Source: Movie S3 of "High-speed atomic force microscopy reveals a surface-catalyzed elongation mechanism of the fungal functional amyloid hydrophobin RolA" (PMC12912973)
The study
The authors use high-speed atomic force microscopy (HS-AFM) to film single rodlets, the amyloid-like fibrils formed by the class I hydrophobin RolA from the industrial fungus Aspergillus oryzae. This is purified wild-type protein; there are no cells. Rodlets formed at an air-water interface were transferred to a hydrophobically modified silicon substrate, then covered with RolA monomer solution (7.35 µM, pH 5.0, room temperature).

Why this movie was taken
To look at individual rodlets that lie near other rodlets. It is a single panel, enlarged from a 2 × 2 µm scan. There is no fluorescent label: the image is surface topography in false colour, with raised rodlets appearing bright orange-yellow on the dark brown substrate (no height scale is printed). Frames are 12.75 s apart, with a printed clock running from 0.00 to 267.75 s; playback is ×50. Scale bar 89.6 nm.

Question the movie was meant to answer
Do the rodlets change in length, shape or position over time, where along them does any change occur, and how do neighbouring rodlets behave relative to each other?

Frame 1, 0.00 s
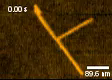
Each straight ridge is a RolA rodlet, an amyloid-like fibril of small, disulfide-bonded hydrophobin proteins. In related class I hydrophobins, monomers refold at a hydrophobic-hydrophilic interface and stack into a cross-β core; on fungal spores and aerial hyphae, rodlet layers make the surface water-repellent. A rodlet should grow when monomers dock onto an exposed end and adopt its fold, so the tips are the likely growth sites, although monomers might also add along the sides or start new rodlets there. Here preformed rodlets lie on a hydrophobic substrate under RolA solution, which supplies building blocks, and the experiment asks whether they lengthen, shrink or move, and what happens where they meet.

At the start, one rodlet about 330 nm long carries a second, about 160 nm long, that meets its flank near the middle at almost a right angle. Both are nearly straight, as expected of stiff fibrils. The shorter rodlet does not continue past the contact, leaving one free tip, while the longer one has two. The junction could be a true branch, a chance landing or growth halted by collision; one frame cannot decide. The longer rodlet is thicker over roughly 50 nm at one end, perhaps because a short second rodlet lies alongside it.

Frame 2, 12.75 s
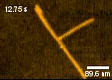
The longer rodlet is elongating at one end only. Measured from the junction, its thin tip has advanced by about 15-20 nm and now reaches the edge of the view, so this is a minimum, at least 1 nm/s. RolA monomers are probably docking onto that exposed tip and refolding to extend its stack. The thickened end of the same rodlet and the free tip of the shorter one keep their distances from the junction. Because all three tips share the same solution, this difference hints at unequal ends or a temporarily stalled state, but one interval cannot separate them. The whole assembly shifts together by a few nanometres, most likely scan drift.

A small bump is now clear on the longer rodlet's flank, 35-40 nm past the junction and opposite the shorter rodlet. A weaker swelling was probably already there at 0 s. It could be an attached RolA cluster, perhaps the start of a side rodlet, or a passing adsorbate; its persistence will tell.

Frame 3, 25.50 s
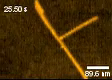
Two tips that held still in the last interval have now elongated, so the longer RolA rodlet can grow from both ends. Measured from the junction, its thickened end has advanced by at least 18 nm and now leaves the view, while the shorter rodlet's free tip has gained about 15 nm. Both rates are at least roughly 1 nm/s, similar to the first tip, which remains out of view. The earlier hint of intrinsically unequal ends is therefore weakened: a temporary stall followed by renewed monomer docking fits better, though what releases it is unknown.

The shoulder of the thick segment stays about 130 nm from the junction, and a narrower extension projects beyond the thick part. Possibly one of two side-by-side rodlets has outgrown its partner. The junction angle is unchanged, with no growth through the contact. The flank bump persists at the same place without lengthening, favouring an attached RolA cluster over a passing adsorbate.

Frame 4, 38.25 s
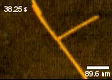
The shorter RolA rodlet keeps elongating at its free tip, probably as monomers continue to dock there. Measured from the junction, it gains about 8-10 nm, or roughly 0.7 nm/s, somewhat less than the previous 15 nm; drift and pixel size make the slowdown tentative. Its other end stays joined to the longer rodlet and does not grow through it, so that tip is probably blocked. Both ends of the longer rodlet are out of view, so their growth cannot be measured.

The longer rodlet looks tilted by 1-2°, which drift during the scan can explain. Its thick shoulder stays 120-125 nm from the junction, within error of before, so if a second rodlet lies alongside, it is not visibly lengthening toward the junction.

The flank bump looks dimmer but still stands out from the flank at the same place and by about the same few nanometres. A passing adsorbate is therefore less likely than a small attached RolA cluster near the resolution limit, and its brightness probably varies from scan to scan.

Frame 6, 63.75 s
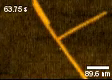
A second RolA rodlet is probably growing along the flank of the longer one, using it as a neighbour to run beside. The shoulder of the thick segment, on the side facing the shorter rodlet, advances toward the junction from about 120 to 72 nm away: roughly 10 nm in the first half of the interval, then nearly 40 nm (about 3 nm/s) in the second. The thick part lengthens to about twice its earlier extent, so monomer addition at the shoulder fits better than sliding of a fixed-length rodlet. The earlier stationary shoulder was thus a pause, and slow-then-fast growth supports tips switching between stalled and active states.

The shorter rodlet's free tip also gains about 35 nm, a little faster in the second half, so its suspected slowdown did not persist. Its joined end still does not cross. The flank bump stays at its old position without lengthening, as a small attached cluster would.

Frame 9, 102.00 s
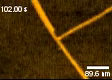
The side-by-side RolA rodlet keeps extending along the flank of the longer one, and its leading tip closes from about 72 to 38 nm from the junction. It advances by a steady 11-12 nm in each of the three scans, or about 0.9 nm/s, so the earlier 3 nm/s burst did not last. Meanwhile, the thick segment stays broad right up to the edge of the view, where it looked narrower before. A sliding, fixed-length rodlet would leave thin flank behind, so this strengthens tip growth by monomer docking, perhaps at both ends.

The shorter rodlet's free tip grows at a similar pace, about 11 nm per scan, until it leaves the view; its later growth cannot be measured here. Its joined end still does not cross.

Only a faint, non-elongating trace remains at the old bump, so it is not acting as a branch. The side rodlet is heading into the corner where the shorter rodlet meets the flank, which will test whether contact blocks a growing tip.

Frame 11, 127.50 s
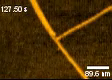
The side-by-side RolA rodlet is still adding length toward the junction, but more slowly as it enters the corner beside the shorter rodlet. Its leading tip moves from about 38 to 25-28 nm from the junction in the first scan, then to about 20 nm in the second, so the rate falls from nearly 1 to about 0.5 nm/s. With tip blur of several nanometres, this slowdown is tentative. It could be another of the pauses already seen, or the narrowing corner may limit monomer access. The tip has not clearly touched the shorter rodlet's flank, so blocking by contact remains untested.

The thick segment stays broad to the edge of the view, again favouring growth over sliding. The shorter rodlet's joined end still does not cross the longer one. The old flank bump is a little clearer at the same place, supporting a small attached RolA cluster that is not elongating.

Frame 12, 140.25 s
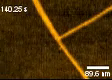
The side-by-side RolA rodlet has now reached the shorter rodlet. The notch that separated its leading tip from the junction has filled in, so the thick segment runs right up to the contact, while the longer rodlet stays thin just beyond it. The tip has closed the remaining gap, at most about 20 nm, in one scan, at up to roughly 1.5 nm/s. Growth into the corner at this pace gives no sign that the narrowing space restricts monomer access; the slight slowdown was more likely a brief pause or measurement error.

The tip probably grew until it met the shorter rodlet's flank, although tip blur could hide a gap of a few nanometres. If contact denies incoming monomers a docking face, growth should now stop here, as it may have done at the shorter rodlet's joined end. One frame of contact cannot show this.

The longer rodlet is now bent by about 5° at the junction, bulging away from the shorter rodlet. This built up gradually from about 60 s, before contact, so the arriving tip did not start it. The flank cluster remains faint and does not elongate.

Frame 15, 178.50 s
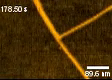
The side-by-side RolA rodlet has stopped at the shorter rodlet, as expected if contact blocks its growing tip. Over three further scans (about 38 s), the thick segment still ends at the junction and the longer rodlet stays thin beyond it. At its earlier 0.5-1.5 nm/s, the tip would have added roughly 20-55 nm, enough to see. The shorter rodlet's flank probably leaves too little room for monomers to dock and refold on the tip. However, this tip also stood still for a similar time at the start of the movie, so a spontaneous pause remains possible. In the authors' wide-field recording of the same rodlets, the longer rodlet's thin tip also stands still over this interval with nothing visible touching it, while its other end keeps growing. Monomer is thus still available, but free tips can stall too.

The shorter rodlet is not pushed aside or detached, and the longer rodlet's bend at the junction does not increase after contact. Stopping seems easier than displacing a surface-bound neighbour. The shorter rodlet's joined end still does not cross, and the flank cluster stays small and faint.

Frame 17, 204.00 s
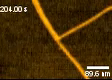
The side-by-side RolA rodlet stays stopped at the shorter rodlet, now for about 64 s since contact. Its longest earlier pause in view was about 38 s, which favours blocking by contact. Duration alone is weak evidence, though: in the wide-field recording of the same rodlets, the longer rodlet's thin tip has stood still for just as long with nothing visible touching it. The timing is stronger support, because this tip stopped as it met its neighbour. The wide-field recording shows a second such case, where the shorter rodlet's outer tip met another rodlet about 300 nm from the junction at about 128 s and did not grow through it. The longer rodlet remains thin beyond the junction; the flank cluster is small and does not elongate.

The shorter rodlet's outer part is turned by about 5° from its inner part. This is not new: the turn has built up over successive scans since about 102 s. The longer rodlet's bow at the junction has reached 6-7°, away from the shorter one. Persistence makes real bending more likely than scan distortion. Perhaps the shorter rodlet is being pressed between its two neighbours, but both bends began before its outer tip met the obstacle, so this is a guess.

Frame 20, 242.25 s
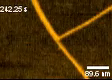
The side-by-side RolA rodlet remains arrested at the shorter rodlet's flank, now about 102 s after contact. At 0.5-1.5 nm/s it would have added at least 50 nm, yet the longer rodlet is still thin just beyond the junction. Steric blocking of the growing tip, leaving monomers no room to dock, is the favoured explanation because growth stopped on contact and has not resumed. In the wide-field recording of the same rodlets, the longer rodlet's thin tip ends a stall of about 75 s and grows again in this interval, without having been visibly blocked. The arrested tip has now been still longer than that, which fits a block but does not prove it. The thick segment does not shrink either, so the stopped tip shows no net loss of subunits.

The shorter rodlet's outer part stays turned by 4-5° in all three scans, and the longer rodlet's bow of 5-7° at the junction also persists. Both are therefore probably real, gentle bends rather than scan distortion, although nothing here shows what force holds them. The flank cluster still does not elongate, and growth at the outer tips is out of this view.

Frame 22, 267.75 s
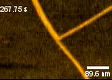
The RolA rodlets hold their arrangement to the end, with no visible change. The side-by-side rodlet still ends at the shorter rodlet's flank about 127 s after contact, and the longer rodlet stays thin just beyond. At 0.5-1.5 nm/s, an active tip would have added at least 60 nm, so blocked monomer docking remains the best explanation. An unusually long spontaneous pause cannot be excluded, since free tips of the same assembly also stall, and showing that the tip is still competent would require removing the obstacle. Monomer has not run out: the wide-field recording shows the longer rodlet's thin tip still gaining several nanometres beyond this view.

The thick segment has not shortened and the shorter rodlet has not been displaced, so contact appears to arrest growth without net subunit loss or pushing a neighbour away. The shorter rodlet's joined end has never crossed, which is consistent with the same kind of block, although its arrival was not seen. The gentle bends of both rodlets persist without increasing. The flank cluster is still at its original place and never elongated, giving no evidence of side branching.

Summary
RolA rodlets are stiff, amyloid-like fibrils that probably grow when monomers from solution dock on an exposed tip and refold to extend the stack. At 0 s, a shorter rodlet meets the flank of a longer one. By 12.75 s one tip of the longer rodlet has advanced, and by 25.50 s its other end and the shorter rodlet's free tip have too, at roughly 1 nm/s. The shorter rodlet keeps growing until it leaves the view by 102.00 s, while its joined end never crosses.

Meanwhile, what is probably a third rodlet lies along the longer one. Its inward tip stays 120-130 nm from the junction until 38.25 s, then closes to 72 nm by 63.75 s, 38 nm by 102.00 s and about 20 nm by 127.50 s, mostly near 1 nm/s with one burst of 3 nm/s. It reaches the shorter rodlet at 140.25 s and stops until 267.75 s, probably because contact leaves incoming monomers no room to dock. No rodlet visibly shortens.

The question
The movie answers partly. Rodlets lengthen at their ends: compare 0.00, 12.75 and 25.50 s for the longer rodlet's two ends and the shorter one's free tip, and 38.25-127.50 s for the side-by-side rodlet. They stay in place, and small shifts are near drift limits. They do not stay perfectly straight: from about 60 s the longer rodlet gradually bows to 6-7° at the junction, and from about 102 s the shorter one's outer part turns by about 5°; both bends persist, with unknown cause. Neighbours behave in two ways: one rodlet extends along another's flank, and its tip then stops at a crosswise rodlet without displacing it or growing past (140.25-267.75 s). End growth and the stop are clear. Blocking as the cause is likely but not proven: the stop coincides with contact, and the authors' wide-field movie of the same rodlets (Movie S1) shows the shorter rodlet's outer tip likewise held where it meets another rodlet, at about 128 s on this clock. That movie also shows a free tip stalling, so the length of the stop alone does not prove a block.

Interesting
First, tips seem to switch between stalled and active states. Two tips that stood still until 12.75 s had advanced by 25.50 s, and the side-by-side rodlet paused for about 38 s. In the wide-field movie, the longer rodlet's thin tip pauses for about 75 s, grows, then stops for minutes with no visible contact. Stop-and-go growth is known from prion protein fibrils, where it is attributed to wrongly bound end molecules (PMC10100569); local substrate contacts are another possibility. I am fairly sure of the pauses, not of their cause; dwell times from many tips at several monomer concentrations would test it.

Second, a rodlet elongates closely along its neighbour. Such tracking could help build the laterally associated rodlet layers known from class I hydrophobins (PMC5304692). Growth is fairly sure, but attraction between flanks is a guess: the two may simply have started parallel. Tracking rodlets that approach at different angles, or mutating exposed side residues, would help.

Third, the stopped tip neither shrinks nor displaces its neighbour for about 127 s, and in the wide-field movie the thick segment still ends at the junction about 25 minutes after contact. Collisions could therefore fix boundaries between differently oriented patches. Stability is clear here; the wider role is speculative. Cutting away the obstacle with the AFM tip would show whether growth resumes, and washing out monomer would test tip stability.

